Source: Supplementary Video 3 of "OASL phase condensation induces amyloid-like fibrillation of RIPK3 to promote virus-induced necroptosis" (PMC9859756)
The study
The authors infect mouse primary tail fibroblasts with murine cytomegalovirus (MCMV) and other viruses, and test what OASL (OASL1 in mouse) does in virus-induced necroptosis, a form of cell death. They also study the physical behaviour of the protein in cells and in vitro.

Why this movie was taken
It is one of a set of fluorescence recovery after photobleaching (FRAP) recordings at different times after infection. Live Oasl1–/– fibroblasts expressing OASL1–mCherry (red) were infected with MCMV-M45mutRHIM, a necroptosis-sensitive mutant; the label reads 8 hpi (hours post-infection). A cytoplasmic OASL1–mCherry focus, also stained with the nucleic acid dye SYTO 45 (no separate dye channel is visible in the frames supplied), was partly bleached with a 560 nm laser. The dashed rectangle marks the bleached area. Single panel, 37 °C; printed clock 00:00 (Pre-Bleach) to 01:59 (min:sec), 120 frames; the methods state 2 s intervals. Scale bar 10 µm.

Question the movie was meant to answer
After part of the focus is bleached at this stage of infection, does OASL1–mCherry fluorescence return there, and if so how fast and how fully?

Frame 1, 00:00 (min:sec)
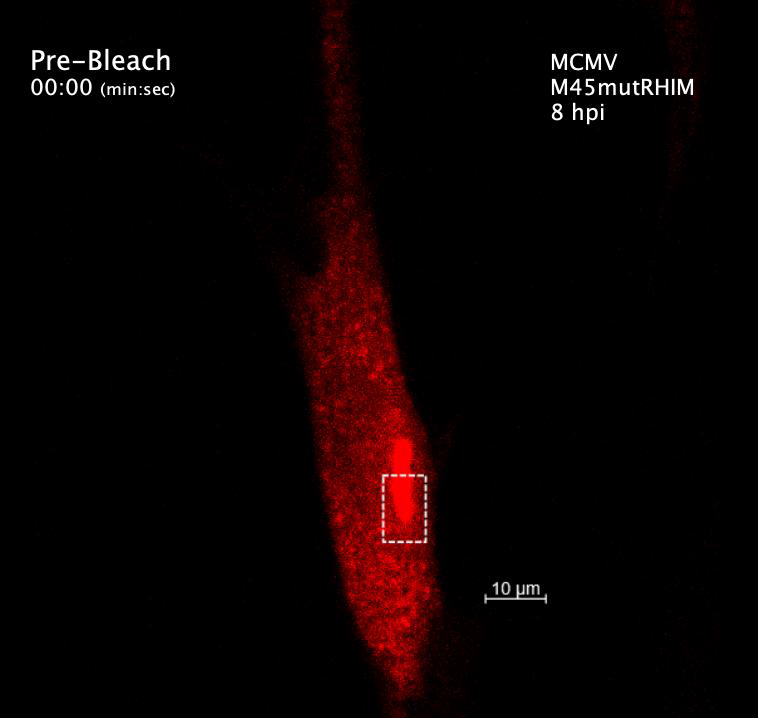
This mouse fibroblast, 8 hours into infection, has split its OASL1–mCherry between a dilute, grainy pool throughout the cell body and one dense cytoplasmic focus about 13 µm long and 3 µm wide near the cell edge. OASL1 is interferon-induced and, from other work, lacks the oligoadenylate-synthesising activity of its OAS relatives but can still bind RNA. The cell lacks its own OASL1, so the tagged protein is the only source.

Normally the MCMV protein M45 uses its RHIM motif to block RHIM-dependent signalling. With that motif mutated, ZBP1, which senses viral RNA, can engage RIPK3, and RIPK3 activates MLKL to rupture the membrane. An OASL1 focus could plausibly concentrate such partners, but none is labelled here.

The cell still looks intact: it is spindle-shaped and retains its cytoplasmic OASL1–mCherry, so there is no sign of lysis. The focus is elongated rather than round, as expected for a gel or solid, although a liquid confined or wetting a surface could also look like this. Shape alone cannot decide.

Bleaching the end inside the rectangle will test this. Mobile OASL1 should refill it from the unbleached half or the cytosol; locked molecules should leave it dark. The focus looks close to detector saturation, which could hide small differences in brightness.

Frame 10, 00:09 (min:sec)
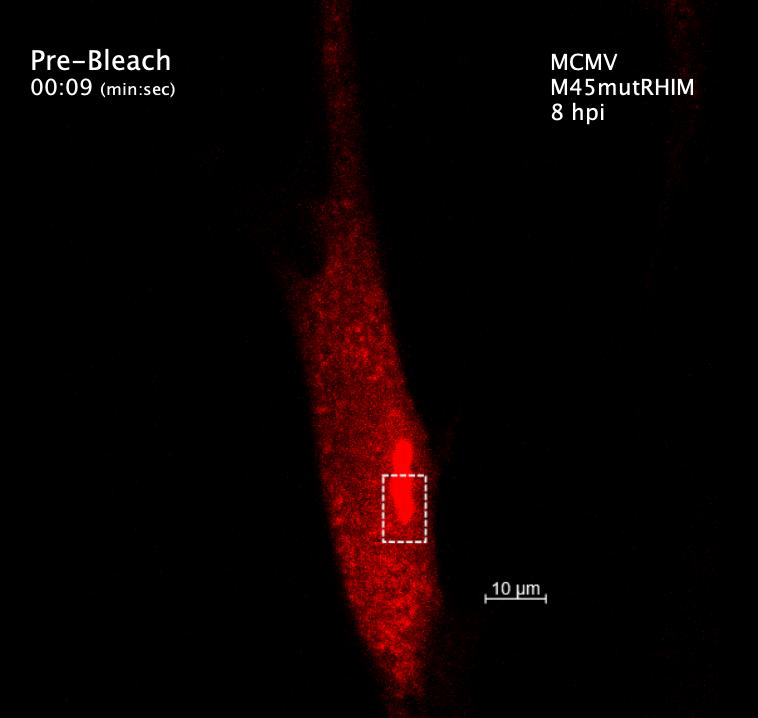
The OASL1 focus is stable over these nine seconds before bleaching: it keeps its length and brightness, stays in place to within about 0.1 µm, and neither grows, splits nor rounds up. This does not mean its molecules are still. A steady focus could be a locked assembly, or one whose OASL1 exchanges with the cytosol at equal rates in and out, and only bleaching can separate the two. A viscous or surface-bound liquid could also keep this elongated shape for so short a time.

The grain of the dilute OASL1–mCherry is partly a lasting structure: under the pixel flicker of detector noise, patches of more and less protein about a micrometre across keep their places in the cytoplasm. They are probably gaps where organelles exclude the protein, or small OASL1 clusters. They say nothing about how fast the molecules between them move.

The cell is already shifting slightly. The thin process on the far side of the cell body from the bleach box creeps toward the body by a few tenths of a micrometre, while the opposite end stays put. The cytosol keeps its signal, so there is still no sign of lysis. Imaging alone causes little visible fading, though near-saturation in the focus could mask a small loss.

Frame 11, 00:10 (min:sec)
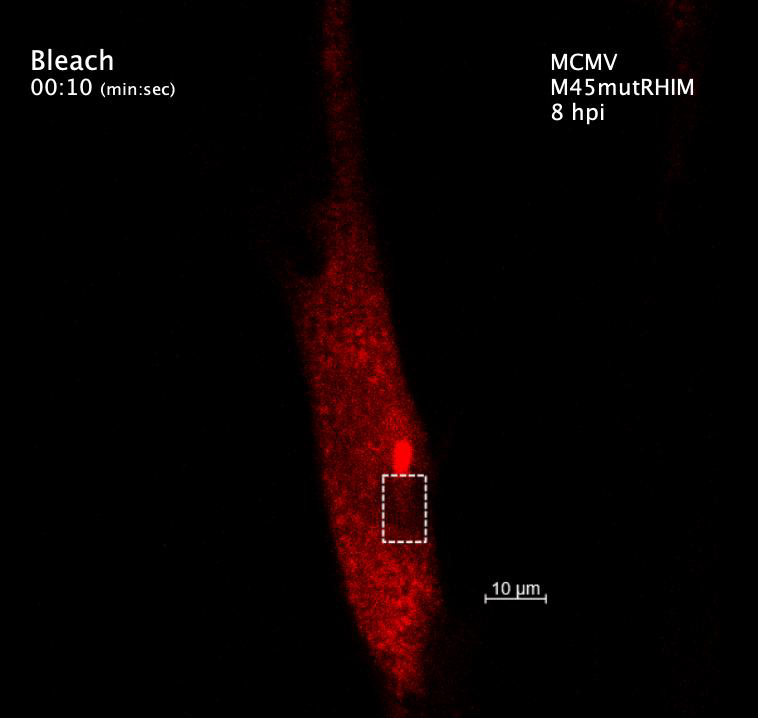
The laser has destroyed mCherry in a little over half of the focus, about 7.5 µm of its length, but the OASL1 protein is presumably still there, now unseen. This loss within one frame is photobleaching, not dissolution or transport. About 5.5–6 µm of focus stays bright up to the rectangle's edge. That fits slow internal mixing, although near-saturation could hide some dimming of the bright stub.

The dilute OASL1–mCherry in the rectangle was bleached too, and the loss spread beyond it: cytosol several micrometres to the side drops by about 16%, the far parts of the cell by only 3–5%. Soluble OASL1 therefore probably diffused through the beam while it was on. The cell body and its process have also advanced along the cell axis by 0.25–0.4 µm since the previous frame, as much as in about ten ordinary frames. The exposure may have lasted longer than the one second on the clock, or the cell may have twitched. This makes the sharp step at the stub stronger evidence for poor mixing if the exposure was long.

The cytosol is an internal comparison: soluble OASL1 should diffuse back within seconds, whereas return inside the focus needs exchange or internal movement. Even freely mixing OASL1 could not restore full brightness from the stub alone; unbleached cytosolic protein would have to enter. There is no sign of lysis.

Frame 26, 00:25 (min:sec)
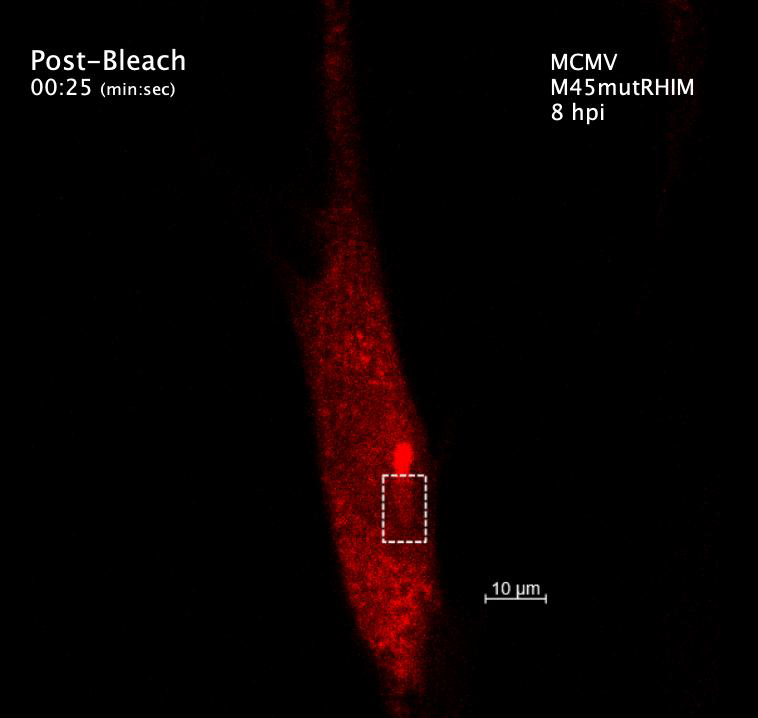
The bleached part of the focus is regaining OASL1–mCherry. Within about 5–10 seconds a faint streak appears where the bleached segment lay, and by 00:25 it covers most of that length, a little brighter than the cytosol beside it. Roughly a quarter of the displayed brightness lost at the bleach is back after 15 seconds, probably less in truth because the focus was near saturation beforehand. The return of signal along the original shape supports the presumption that the bleached protein stayed in place. The focus therefore holds some exchangeable OASL1, though 15 seconds cannot separate a slow majority from an immobile one.

The gain is similar from the stub to the tapered tip, about 8 µm apart. The segment looks brightest next to the stub, but it already did in the first frame after the bleach, so that gradient is not evidence of movement from the stub. Even return along the whole length is better explained by cytosolic OASL1 binding all along the sides. Fluorescent proteins can also recover from a reversible dark state (PMC4169462), and this could contribute to the earliest rise.

The stub stays bright and its boundary remains abrupt, as expected if internal mixing is poor, although saturation may hide a modest loss. The cell still shows no sign of lysis.

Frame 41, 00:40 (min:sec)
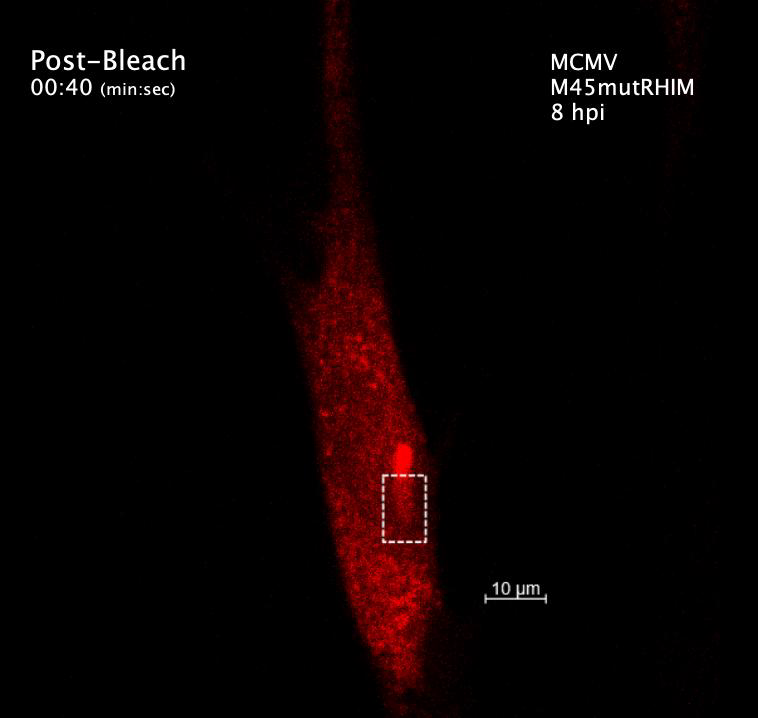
Unbleached OASL1–mCherry keeps accumulating in the bleached part of the focus, more slowly than in the first 15 seconds and without a jump. Thirty seconds after the bleach the streak stands out more clearly from the cytosol, with roughly a third of the displayed loss regained, yet it remains far dimmer than the stub. The cytosol beside the focus, toward the cell interior, has by now largely evened out with its surroundings, so soluble supply is probably not the main limit. More likely, entry, unbinding of bleached molecules or movement within the dense focus sets the pace.

The gain is somewhat larger beside the stub than at the tip, so some OASL1 may move along the focus, but most of the gradient was present from the first frame after the bleach and the tip is brightening too. Exchange through the sides therefore seems the larger route. The continuing rise makes a fast dark-state recovery of mCherry a less complete explanation, but a slower one remains possible.

The whole focus is also sliding along the cell axis, by about 0.25 µm in this interval, carrying the stub toward the bleach box. That is too little to account for the brightening farther out. The stub shows no clear loss, though near-saturation could hide one. With the signal still climbing, a slow mobile fraction cannot yet be told from a largely locked one. The cell remains intact.

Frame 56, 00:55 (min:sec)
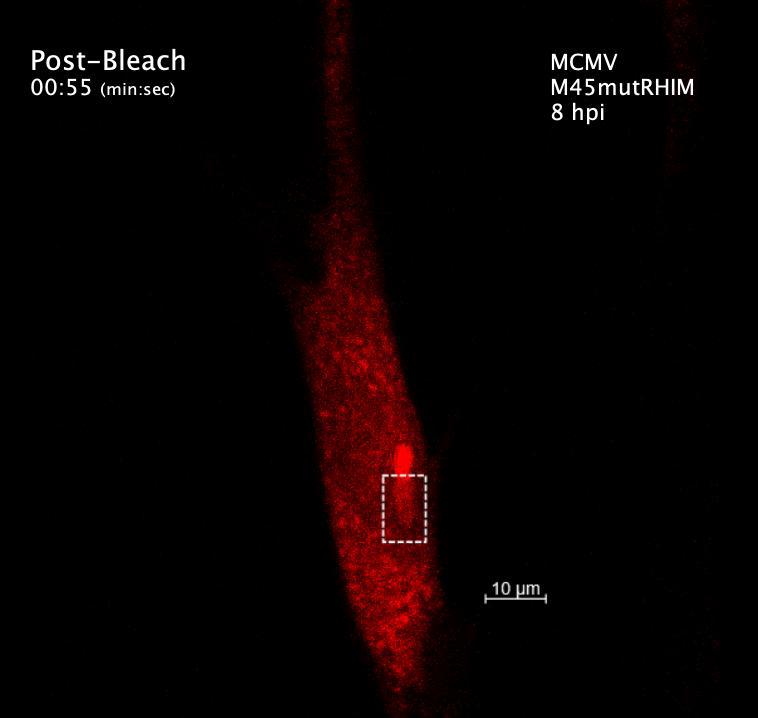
The bleached segment is still regaining OASL1–mCherry. Over these 15 seconds the gain is small but steady along its whole length, clear once single-frame flicker is averaged out, and roughly a third to two-fifths of the displayed loss has returned 45 seconds after the bleach. The labelled protein marks the segment's full original length and tapered tip, so the bleached scaffold evidently kept its shape while a minority of its molecules was replaced.

The segment remains far dimmer than the stub, and their boundary keeps its place within the focus. A freely mixing liquid would be expected to have blurred such a step, so much of the OASL1 is probably held by lasting contacts, perhaps with RNA or other proteins.

The focus as a whole keeps moving along the cell axis, by more than half a micrometre since the bleach. Tip and stub move together, so this is transport of an intact body and not growth or flow within it. It brings bright stub up to and over the edge of the bleach box, and brightening just inside that edge should not be read as OASL1 spreading along the focus.

Recovery is decelerating, but whether it is levelling off is unclear. The cell remains intact.

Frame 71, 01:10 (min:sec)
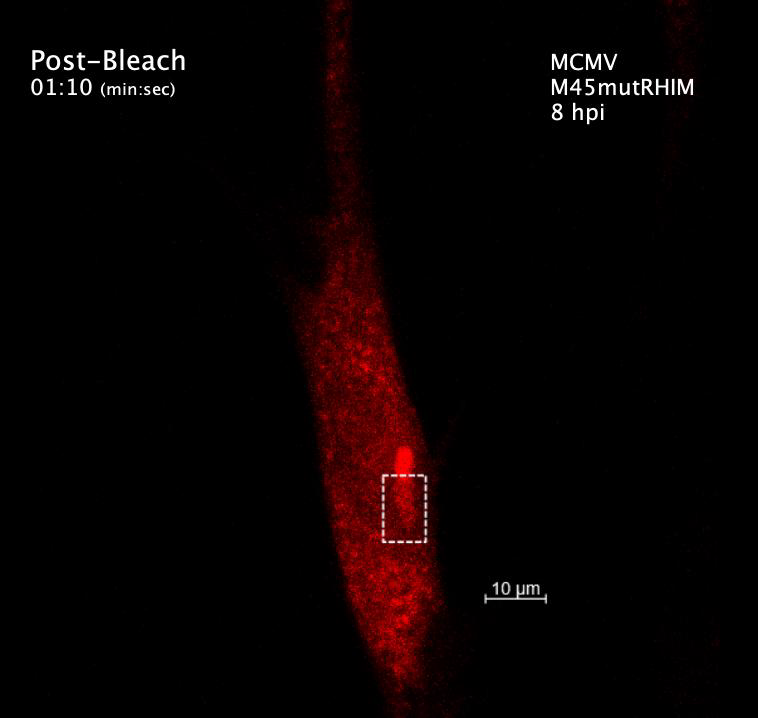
One minute after the bleach, the focus is still taking up unbleached OASL1–mCherry at about the pace of the preceding 15 seconds. The gain is clear when successive frames are averaged, in the middle and far parts of the segment as well as beside the stub, and close to half of the displayed loss has returned over most of its length, less at the tip. Exchange is therefore continuing and has not stopped at a small mobile fraction, although it is slower than in the first seconds.

The returned signal looks patchy in single frames, but the patches do not persist and are probably noise. The segment is still brighter near the stub than at the tapered tip. Because the tip gains as much as the part beside the stub, entry of cytosolic OASL1 along the sides is more likely to dominate than movement along the focus. A thicker focus near the stub would also give this gradient.

The segment stays clearly dimmer than the stub, and the step between them travels with the focus as it slides along the cell, which again argues against free internal mixing. The cell retains its cytosolic OASL1–mCherry, with no sign of lysis.

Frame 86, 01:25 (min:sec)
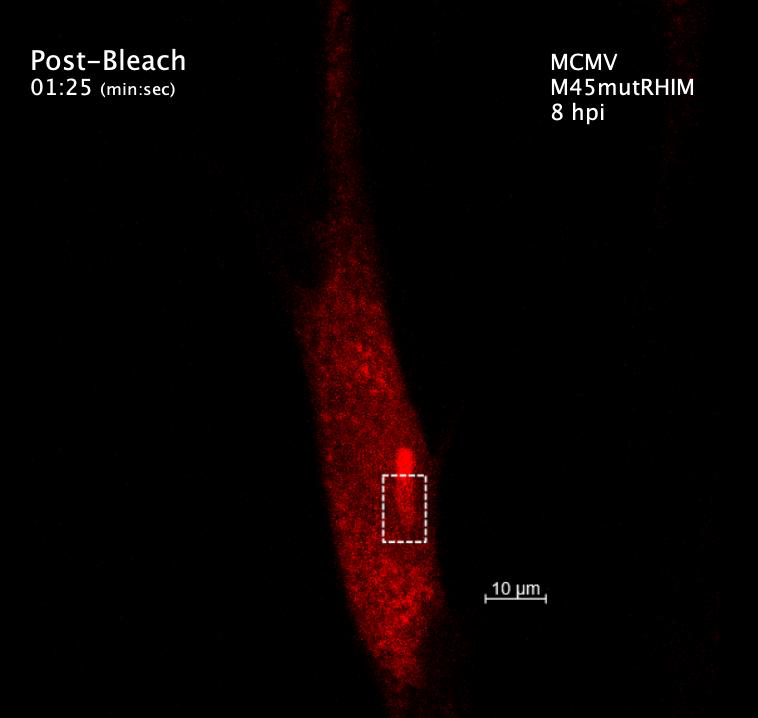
OASL1 exchange in the focus is now slow: over these 15 seconds the bleached segment gains only a little along its length, a rise close to the flicker between frames. About half of the displayed loss has returned beside the stub and in the middle, less toward the tip. The declining rate is what would be expected as an exchangeable pool fills with unbleached protein, though a second, much slower pool could lie beneath it.

The returned OASL1–mCherry is brightest next to the stub and fades toward the tapered tip. This could include molecules creeping along the focus by repeated unbinding and rebinding, but a thicker focus near the stub, with more binding sites, would give the same gradient, and cytosolic OASL1 joining along the sides explains the signal at the tip more simply.

The focus has slid about 1 µm along the cell since shortly after the bleach, keeping its length, so part of the brightening inside the bleach box is the stub moving into it. The step at the stub persists 75 seconds after the bleach, so a substantial share of OASL1 is probably still held by long-lived contacts. The cell shows no sign of lysis.

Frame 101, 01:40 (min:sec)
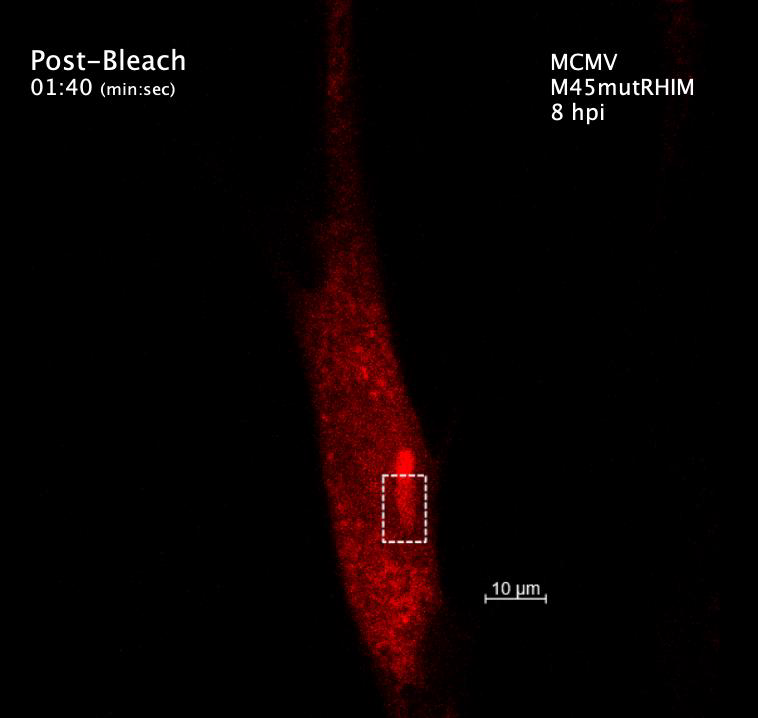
The focus is still taking up unbleached OASL1–mCherry 90 seconds after the bleach. The bleached segment is brighter and more continuous than at 01:25, across its full width and almost to its tapered tip. The gain is modest but appears along the whole segment when several frames are averaged, so it is more than flicker. Roughly half of the displayed loss has now returned, which points to a sizeable exchangeable share, although a locked fraction may remain.

The segment is brightest next to the stub, and the step there looks less steep against the drawn outline, mainly because the whole focus has slid more than a micrometre along the cell and carried the stub into the bleach box. The step keeps its place within the focus, so this is not good evidence of movement along it. Brightening farther out, which the slide cannot supply, fits entry from the cytosol. Probably OASL1 repeatedly unbinds and rebinds RNA or protein partners in a viscous or gel-like assembly.

The segment is still clearly dimmer than the stub, whose near-saturation hides the true difference. The cell remains intact.

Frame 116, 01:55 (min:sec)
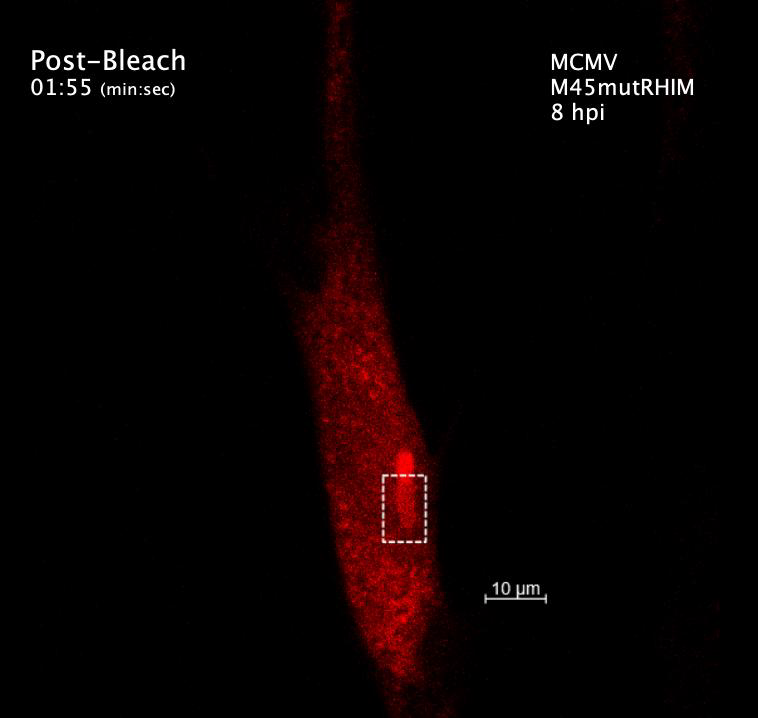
OASL1 recovery in the focus has nearly levelled off 105 seconds after the bleach. Followed along with the moving focus, the bleached segment changes by less than the flicker over this interval. The brightening that remains is largely next to the stub, where the sliding focus is bringing bright material into the bleach box. Roughly half of the displayed loss has returned, and the segment remains clearly dimmer than the stub. The cytosol beside the focus, toward the cell interior, matches that nearby, so the supply of soluble OASL1–mCherry is unlikely to be limiting. Release of bleached molecules from binding sites, or movement through a dense interior, more probably sets the pace.

OASL1 in this 8-hour focus is therefore neither fully locked nor freely mixing. Recovery is slow, decelerating and partial, with a half-time of about 20–30 seconds by the printed clock. The true mobile fraction cannot be read because the focus was clipped before the bleach. A viscous condensate and a gel with reversible contacts both fit. The focus has kept its length and elongated shape while moving about 1.5 µm, which leans toward a gel-like one. The cell remains intact, so this partly mobile state exists before any visible lysis; its role in necroptosis is not tested here.

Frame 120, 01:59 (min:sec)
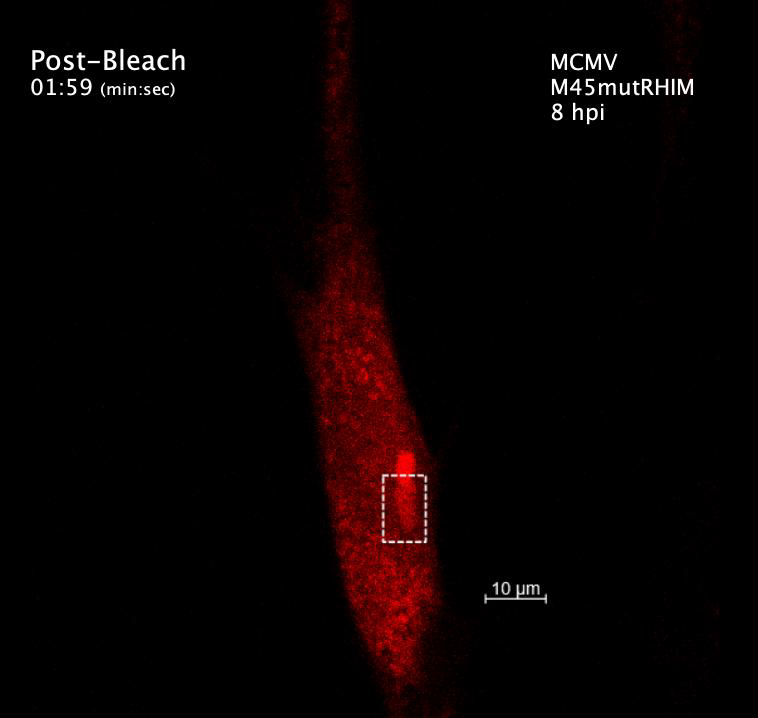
OASL1 exchange produces no resolvable change over these last four seconds. The bleached segment's brightness rises and falls only within frame-to-frame flicker, which is expected when most of the recovery is complete and bleached molecules leave their binding sites over tens of seconds or longer.

At 109 seconds after the bleach, OASL1–mCherry has returned along the segment's original length, but the segment remains clearly dimmer than the stub. The focus therefore contains exchangeable OASL1, with recovery that is slow and incomplete within the recording. Whether the rest is permanently locked or just much slower remains open, and the near-saturated stub is a poor reference for full recovery. If the stated 2-second interval, rather than the printed clock, is correct, exchange is about twice as slow.

The focus is still elongated and the cell is still closed and full of cytosolic OASL1–mCherry, so this partly mobile, probably gel-like state comes without visible lysis. The cell has not been still, however: its upper body and process have drawn 2–4 µm toward the opposite end, which has stayed put. Whether the focus changes later in infection needs the other time points.

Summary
At 8 hours of infection, this fibroblast holds OASL1–mCherry in two states: a dilute cytoplasmic pool and one elongated focus, about 13 µm long and 3–4 µm wide, aligned with the cell. The focus keeps its form before bleaching (00:00–00:09). At 00:10 the laser destroys mCherry in a little over half of it and also depletes the soluble pool around it. Signal returns along the whole bleached segment, fastest in the first 15 seconds, still rising at 01:10 and nearly level by 01:40–01:59, when the segment is still dimmer than the stub. OASL1 therefore exchanges, probably by repeated unbinding and rebinding in a viscous or gel-like assembly.

The cell is also drawing in. Its upper body and process move 2–4 µm toward the opposite end, which stays still, and the focus is carried about 1.5–2 µm with its length nearly unchanged. Bright stub enters the bleach box as a result, so some brightening at the box edge is transport of the whole focus. The cell shows no visible lysis.

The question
Largely answered. OASL1–mCherry returns slowly and incompletely. Followed with the moving focus, the bleached segment regains about 45–55% of the displayed brightness it lost, with a half-time of about 20–30 seconds by the printed clock. Recovery is similar near the stub and in the middle and slightly slower and smaller at the tip, so real molecular exchange, mostly from the cytosol, explains it better than movement from the stub. Soluble OASL1 on the interior side of the focus evens out faster, within about 30 seconds.

These numbers have limits. The focus was clipped before bleaching, so 45–55% is not a true mobile fraction. Steady movement of the cell jumps by about ten frames' worth across the bleach, so the first image may follow the start of bleaching by more than the clock says. The methods' 2-second interval would double the half-time. The companion recordings at 4 and 6 hours recover faster, within several seconds and with a half-time near 17 seconds, which fits a focus that becomes less mobile as infection proceeds. Each is one cell with a differently shaped focus, so this is only suggestive.

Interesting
The cell shortens from one side while its other end is fixed (00:00 versus 01:59), which rules out simple stage drift. Movement is already under way before the bleach, so the laser did not start it. It could be ordinary retraction of a process or an early change in an infected cell; the cause is a guess. Uninfected and necroptosis-resistant cells filmed the same way, with actin and myosin labels, would test this.

The focus moves with the cytoplasm yet keeps its length to within about 0.3 µm. It may be stiff and embedded in, or tethered to, the cytoskeleton. The movement is clear, its mechanical basis uncertain. Depolymerising actin or microtubules, and watching whether the focus rounds up or comes loose, would separate these.

Recovered OASL1 is brightest near the stub (00:55, 01:40), but that gradient was present in the first frame after the bleach. Thickness or binding-site density is the simpler explanation, and a small contribution from movement along the focus remains possible. Motion-corrected, unsaturated FRAP comparing whole-focus with half-focus bleaching would separate entry from the cytosol from internal movement.

The focus stays elongated and parallel to the cell axis. Filaments, membranes or an RNA scaffold might hold this shape, or it may have gelled while stretched. The shape is clear; the mechanism is a guess. Correlative electron microscopy, RNase treatment of permeabilised cells and RNA-binding mutants of OASL1 could distinguish these.

